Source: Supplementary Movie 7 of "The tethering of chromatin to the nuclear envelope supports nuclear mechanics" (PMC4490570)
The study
The authors work with fission yeast (Schizosaccharomyces pombe), which has no lamins. They film the nuclear envelope in living cells and measure its shape changes over time in wild type and in strains lacking inner nuclear membrane proteins (Heh1, Heh2, Ima1) that help attach chromatin to the envelope.

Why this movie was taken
It is one of a set, one nucleus per genotype; this one is the double deletion heh2Δima1Δ, a cell in G2, with no drug mentioned. The envelope is marked with Cut11-GFP, a nuclear pore protein. Right: three z-slices (labelled 8, 7, 6; 0.4 µm apart) in grey, with the computer-fitted contour apparently in red; scale bar 1 µm. Left: the 3D surface rebuilt from the fit, coloured by size of local deformation (dark blue 0 to dark red 200 nm), taken to be relative to the time-averaged surface. The fit is less reliable at the top and bottom caps. Stated timing: every 2.5 s for 5 min, but the file has only 86 frames; no clock is printed.

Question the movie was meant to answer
Does the shape of the nuclear envelope change over time in this strain, and if so where, how much and for how long?

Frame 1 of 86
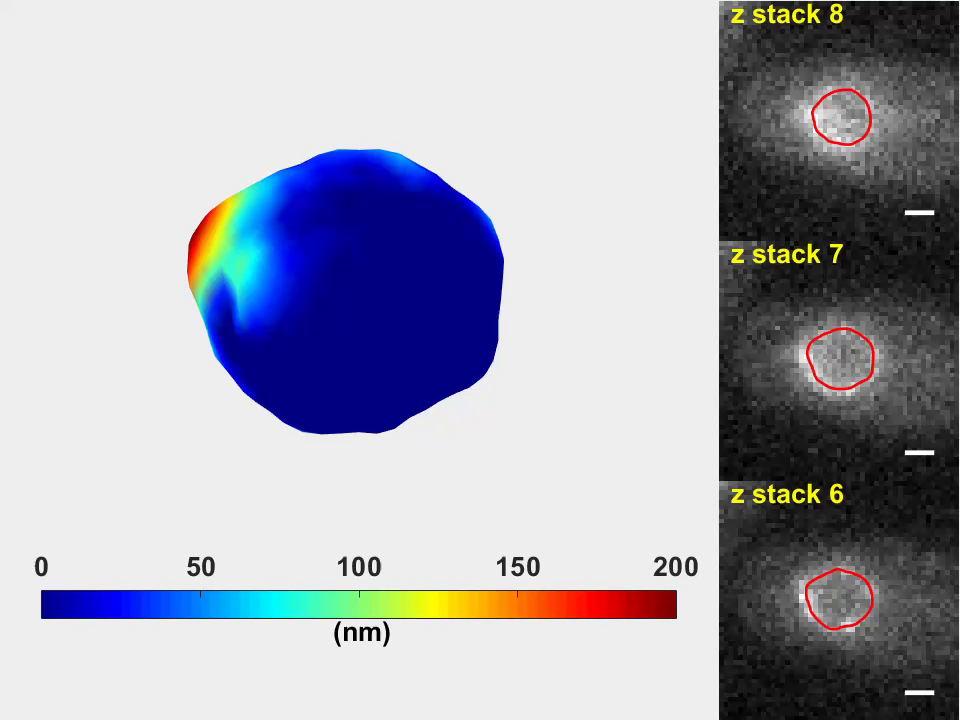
The fission yeast nucleus is bounded by a double membrane studded with nuclear pores, with no lamina beneath it to stiffen it. From other work, its shape reflects membrane tension, the chromatin held against the inner membrane, and cytoplasmic microtubule bundles, which grow along the cell's long axis and push on the nucleus, largely through the spindle pole body and other attachment sites. Heh1, Heh2 and Ima1 help couple chromatin to the envelope; this cell lacks Heh2 and Ima1 but keeps Heh1. The experiment asks whether an envelope with fewer tethers yields more readily to force, and whether it springs back.

In this G2 cell the nucleus is closed and slightly drawn out along the cell's axis, about 2.3 µm long and 2.1 µm wide, with Cut11-GFP pores forming an uneven rim around a dimmer interior. One flank, facing roughly toward a cell end, lies nearly 200 nm outside its time-averaged position at its peak, falling off over a broad shoulder. Most other surface reads near zero, but the map scores only outward displacement: the side facing one lateral wall and the far cell-end shoulder actually sit about 75-100 nm inside their average positions. So this is a local bulge on an elongated nucleus that also lies somewhat toward that cell end, not a swelling of the whole nucleus. A microtubule push transmitted through chromatin or the envelope is a plausible cause, but neither is labelled, and one frame cannot say whether this bulge is transient or lasting.

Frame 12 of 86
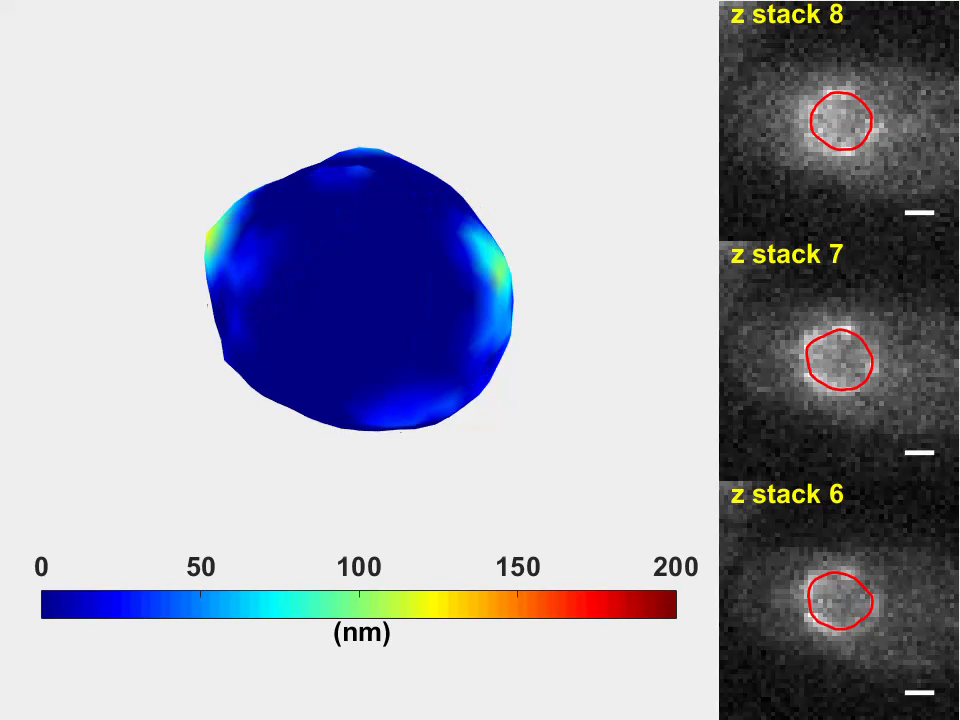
The envelope yields and then largely recovers: the strong bulge facing one cell end subsides from nearly 200 nm to a narrow remnant of about 115 nm. This takes roughly half a minute, given the uncertain frame timing, so most of the deformation is transient. The recovery is uneven. The bulge stays broad for about seven frames and then breaks into smaller patches; its peak flickers to about 50 nm, back above 100 nm, down to nearly baseline and up again in successive frames. Such one-frame jumps are no slower than the sampling, so fitting noise may contribute.

Meanwhile the opposite flank, facing the other cell end, goes from about 40 nm inside its average position to an outward rise of about 50-100 nm, while most of the visible surface between stays quiet. One end withdraws as the other advances, so much of this exchange is the whole nucleus moving some 80 nm along the cell, since the map does not remove such movement. The first flank retreats further than the other advances, however, so the nucleus also begins to shorten along the cell's axis. A microtubule push easing at one end would explain both, with membrane tension and the remaining chromatin attachments, perhaps through Heh1, restoring the surface, but no force is visible here.

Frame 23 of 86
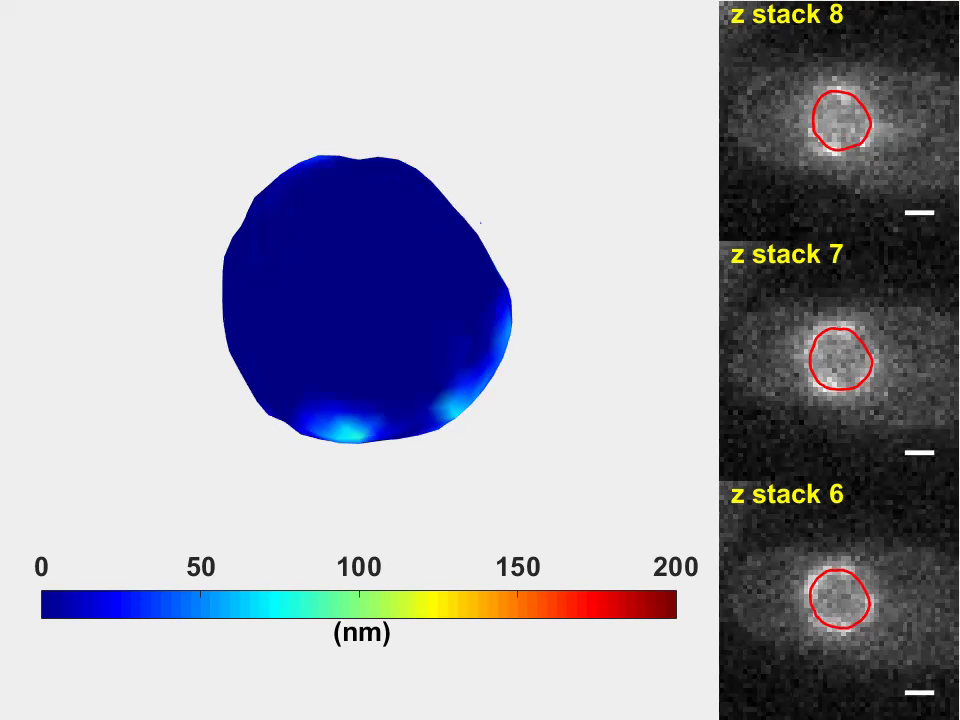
The envelope withdraws from the flank that first bulged, going past its average position, while the flank facing the other cell end becomes the main site of deformation. The old bulge falls from about 115 to 60 nm, then to baseline within roughly 10 s, and does not rebuild here; by then that flank lies some 50-75 nm inside its average position, which the map scores as zero. The opposite flank reaches about 115 nm, and its peak then moves to one shoulder and later to the other. For one frame nearly the whole visible surface reads near zero, before two weaker patches of about 60-75 nm appear, one on the side facing the lateral cell wall.

At first both ends move the same way, the first flank retreating as the opposite edge advances about 50 nm, so part of the exchange is a shift of the whole nucleus along the cell. The opposite edge then falls back while the first flank stays in, and the nucleus ends about 2.1 µm long as well as wide, having shortened by about 130 nm along the axis. This rounding is steadier than the flickering patches and is also seen in the pore-marked rim. It fits an elongated nucleus relaxing once an axial load eases; in other fission yeast work envelope deformations depend on microtubules [PMC8015250], but none is labelled here. Brief peak shifts may partly reflect fitting noise.

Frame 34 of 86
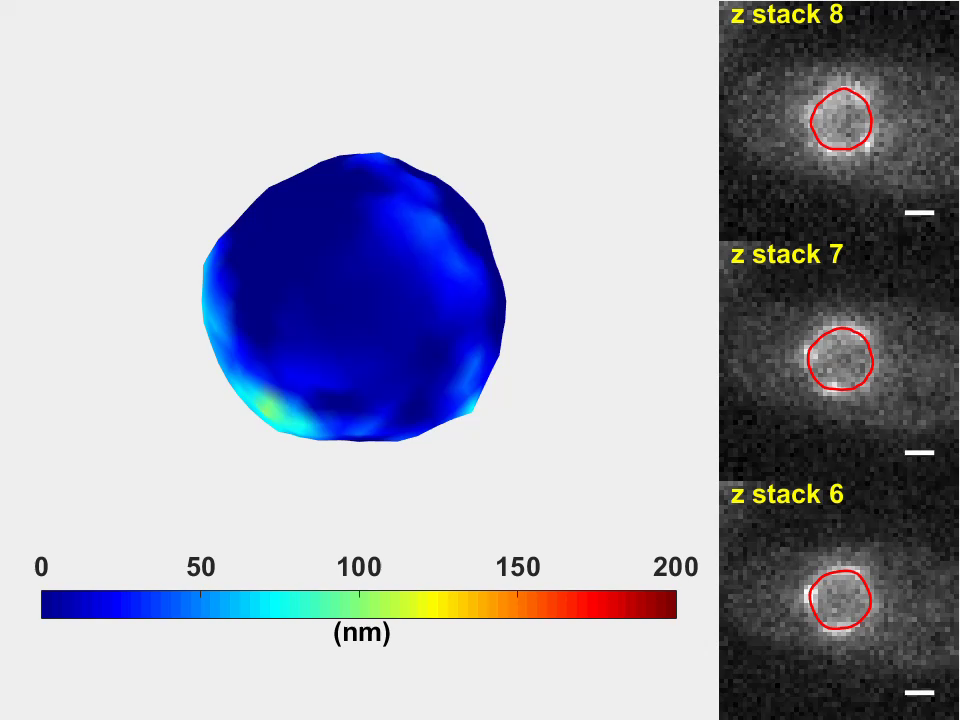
The envelope now deforms in brief, shifting bulges rather than one sustained push. A broad rise of about 70-80 nm toward a lateral wall fades within a few frames. The shoulder near the second cell end then reaches about 90-100 nm, reads nearly flat for two frames, and jumps to about 135 nm, staying high for a second frame before falling to about 60 nm. Such jumps are as fast as the sampling, so fitting noise may contribute, but the return to one shoulder hints at a locally compliant patch.

The first flank rises again and stays modestly raised, at about 50-60 nm, for roughly 10-15 s, its peak ending nearer the lateral wall at about 100 nm. Near-opposite sides briefly bulge together, which drift alone cannot produce and which suggests stretching across the nucleus. In other fission yeast work, microtubules drive envelope deformations and move the spindle pole body along the cell's long axis [PMC8015250]; changes that appear off that axis and vanish within a frame are harder to assign to such a push and could be membrane fluctuation, chromatin movement or measurement noise. Whether missing Heh2 and Ima1 enlarges them needs the wild-type comparison.

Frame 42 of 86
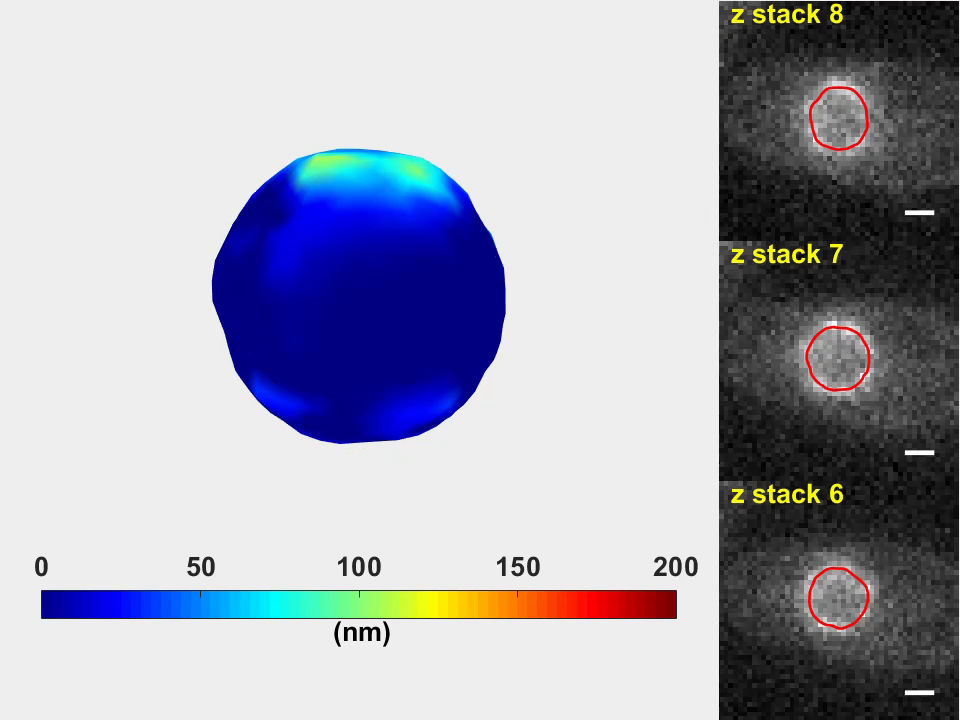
The envelope's bulging shifts from the sides of the nucleus facing one lateral wall to the side facing the opposite wall. The first side rises along a broad arc, with a peak of about 125 nm. It falls almost to baseline within two frames, then rises again at two separate shoulders, to about 120 and 105 nm. As these subside, the opposite side lifts, and its roughly 105 nm bulge broadens over successive frames, so it is less likely to be fitting noise alone. Weak rises persist across the nucleus, so drift cannot explain the whole pattern.

A simple push along the cell's axis does not predict this lateral switch. Chromatin shifting against a soft envelope is one possible driver, though microtubules could act indirectly by turning or squeezing the nucleus. A closed envelope of nearly constant volume would also bulge in one place as it flattens elsewhere. The quick return to baseline again argues for elastic recovery, but recurrence at the shoulders shows that the forces persist or return.

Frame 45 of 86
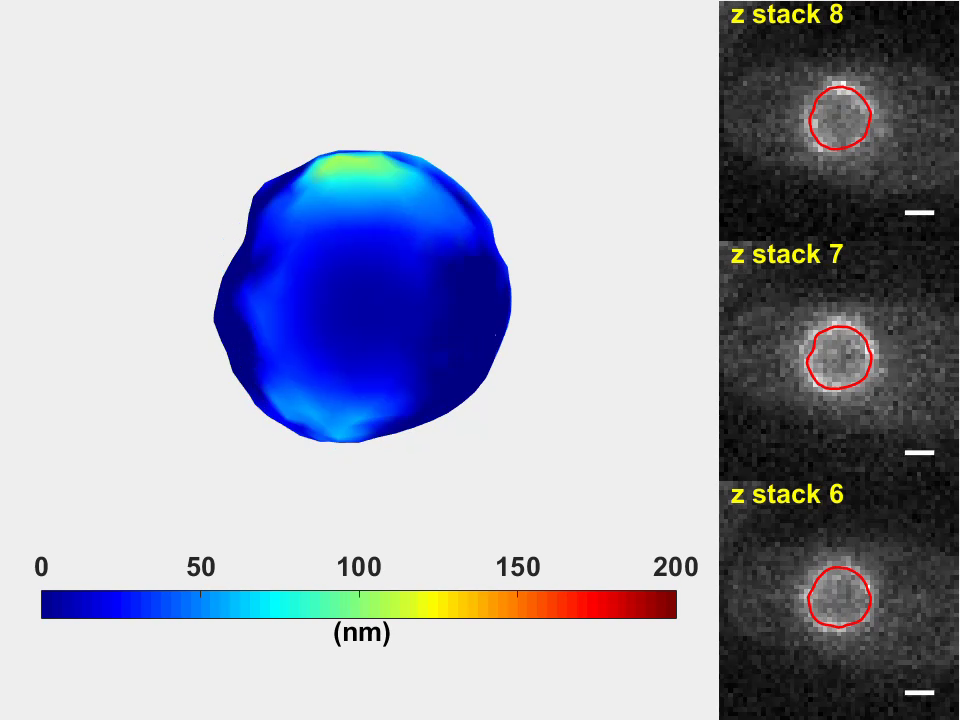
The envelope keeps its bulge toward the same lateral wall for most of the next 8-10 s, ending at about 110 nm, much as it began. The exception is one frame in which this bulge drops to about 50 nm while the opposite side rises to about 115 nm, before both revert. A membrane snapping back and forth that fast is possible, but a brief shift of the nucleus or a poor fit could produce the same swap, so it is not clear evidence of a second push. The bulge's return to the same place does suggest a lasting local force or compliant patch.

By the end, the opposite side also rises weakly, to about 60 nm, while the flank facing one cell end shows a shallow inward notch that the map scores as nearly zero. Outward bulging beside an indentation would fit a nucleus redistributing a nearly fixed volume. A microtubule pressing at the notch is one possible cause, but the dent appears only in the last frame.

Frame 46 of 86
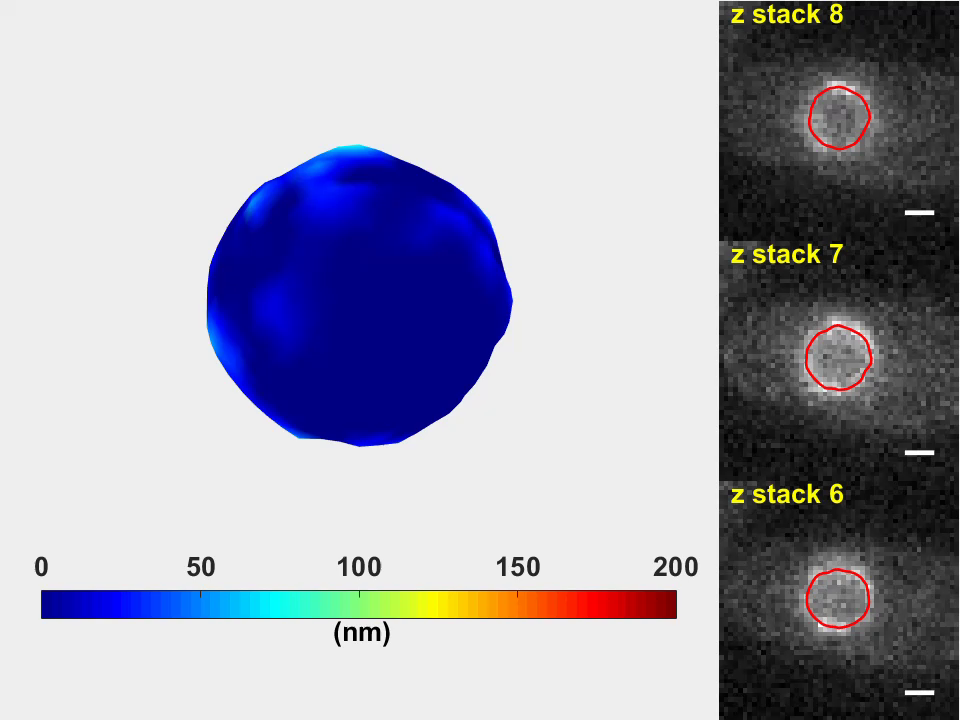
The envelope relaxes toward its average shape within one frame, about 2.5 s if the stated timing holds. The bulge toward the lateral wall drops from about 110 nm to a narrow rise of about 70 nm at the rim, the opposite side's weak rise mostly disappears, and the broad surface between them settles near zero. On the flank facing one cell end, the inward notch fills in and the outline becomes smoothly rounded, with a slight rise of about 60 nm beside it.

Bulges subsiding as a dent fills is what an elastic envelope enclosing a nearly fixed volume would do once a local load eases, perhaps a microtubule letting go or chromatin shifting. But the notch lasted only one frame, so a poor fit is just as likely, and the microtubule press suggested earlier gains no support. The remaining rise at the lateral wall shows that recovery there is incomplete.

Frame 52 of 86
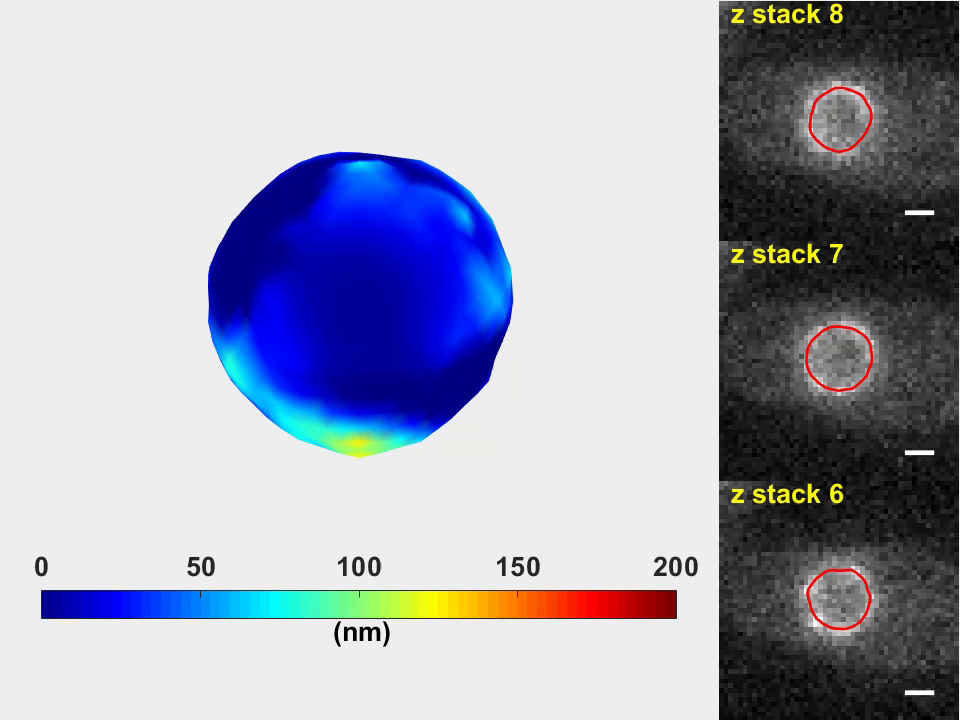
The envelope finishes releasing one lateral bulge, then yields toward the opposite lateral wall. The first bulge rebounds to about 100 nm and spreads as a lower arc, near 75 nm, toward one cell end, where the envelope was already rising at a separate spot. It then subsides, and for a frame or two most of the surface lies near its average. So this patch was not permanently stretched: the load there, whatever it was, eased within about 10 s.

The opposite side then rises to about 75 nm and, one frame later, to about 120 nm, with a broad shoulder toward the same cell end. The first wall's side and the other cell-end side also rise, to about 60-65 nm, so drift alone cannot explain the pattern. With a nearly fixed volume, this would require flattening elsewhere, perhaps at the poorly fitted caps, though a fit that came out slightly too large would look similar. Chromatin shifting against a soft envelope remains a plausible driver, but the newest peak is a single frame and needs to persist.

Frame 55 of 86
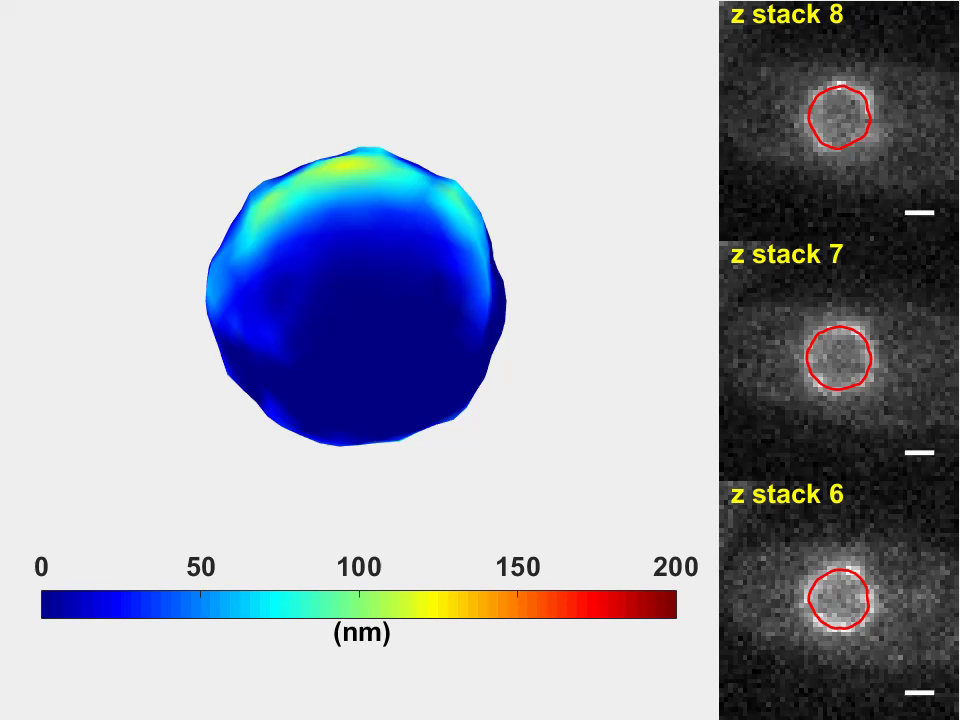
The envelope releases its newest bulge and ends up displaced toward the opposite lateral wall. The roughly 120 nm peak does not persist: one frame later that side has fallen to about 75 nm. Its shoulder toward one cell end then climbs to about 115 nm before the whole side settles near zero, so the deformation there lasted about 5-8 s, if frames are 2.5 s apart. The opposite side meanwhile rises to about 100 nm, dips to about 70 nm and finishes as a broad arc peaking near 120 nm.

In the middle two frames, roughly opposite sides bulge together, and in the first the outline dips inward between them. That fits a soft envelope stretched across the nucleus at nearly fixed volume, perhaps by shifting chromatin. The last frame is different: one half rises as the other retreats, which a small shift of the whole nucleus would also produce, so it is weaker evidence for a new local push. The released side again shows no lasting stretch.

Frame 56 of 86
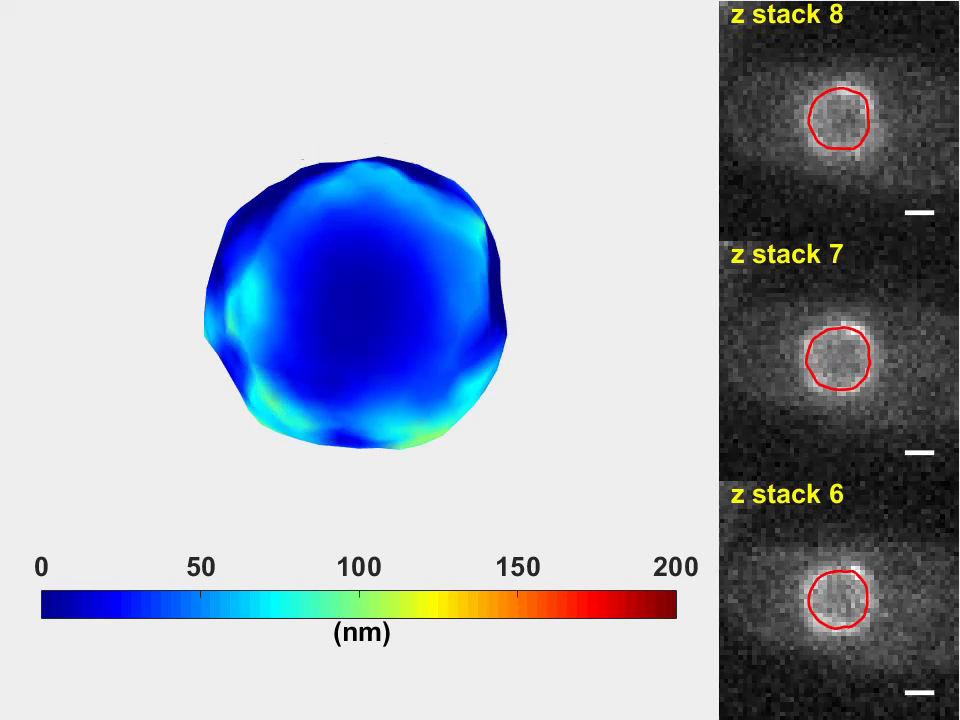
The envelope loses its broad bulge toward one lateral wall within a single frame, and the side facing the other wall, which had just settled, rises again. The first side falls from about 120 nm to about 60 nm, while the other lifts at two separate spots to about 95-110 nm with an almost undeformed gap between them. The flank facing one cell end also rises, to about 80-90 nm.

So quick a reversal supports the earlier suspicion that the last bulge was partly a small shift of the whole nucleus. The paired spots are harder to explain by sideways drift alone and could be local yielding of a soft envelope, perhaps to shifting chromatin. However, weak rises now nearly encircle the visible surface, set inside a rim that is near zero in places. A slight shift in depth, or a poorer fit near the cap, could give that ring, so it is not good evidence of swelling.

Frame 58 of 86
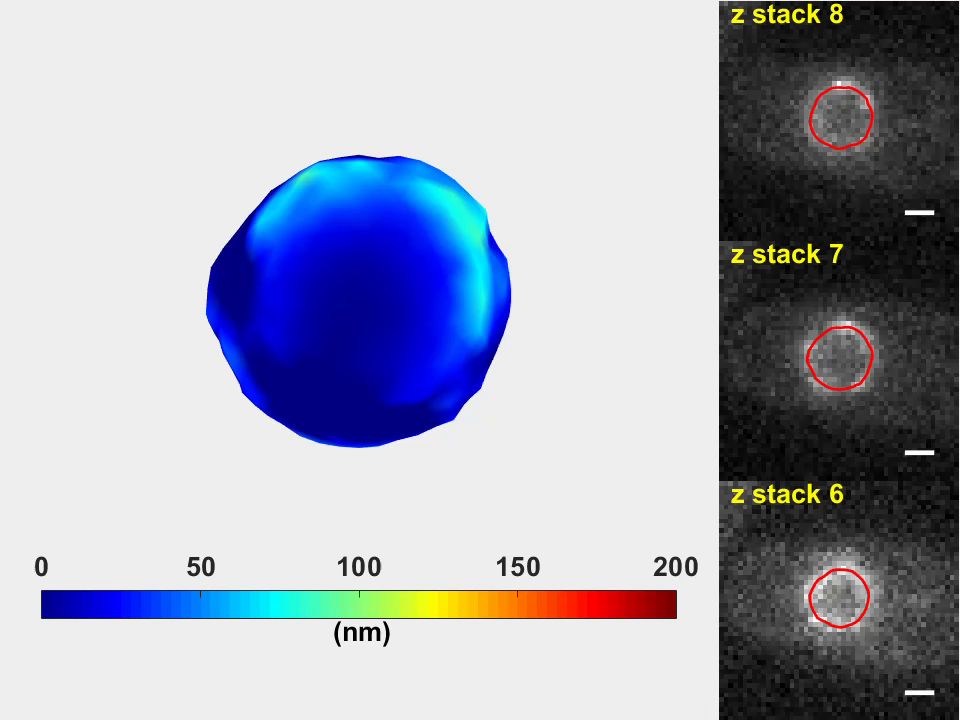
The envelope yields again toward the lateral wall it had just withdrawn from, then partly recovers within about 5 s, if frames are 2.5 s apart. The shoulder between that wall and one cell end jumps to about 135 nm, while a narrow patch nearly opposite stays near 110 nm. The pairing looks like a stretch, but the outline on the opposite side retreats by about 60-85 nm as the bulging side advances by a similar amount, and the diameter joining them does not lengthen. So the jump is mostly the whole nucleus moving some 75-90 nm toward that wall, with a smaller local bulge at the shoulder; a microtubule push or movement of the cell's contents could carry it.

One frame later the strong peak has dropped to a lower arc of about 75-85 nm along the cell-end side, with a separate rise of about 80-90 nm toward the same lateral wall. The opposite half settles near zero, so the paired spots seen earlier there were gone within one or two frames, leaving no lasting stretch. The near-encircling ring is also lost, which again argues against swelling. Because one half is now raised and the other is not, a shift of the whole nucleus may contribute to this last pattern too.

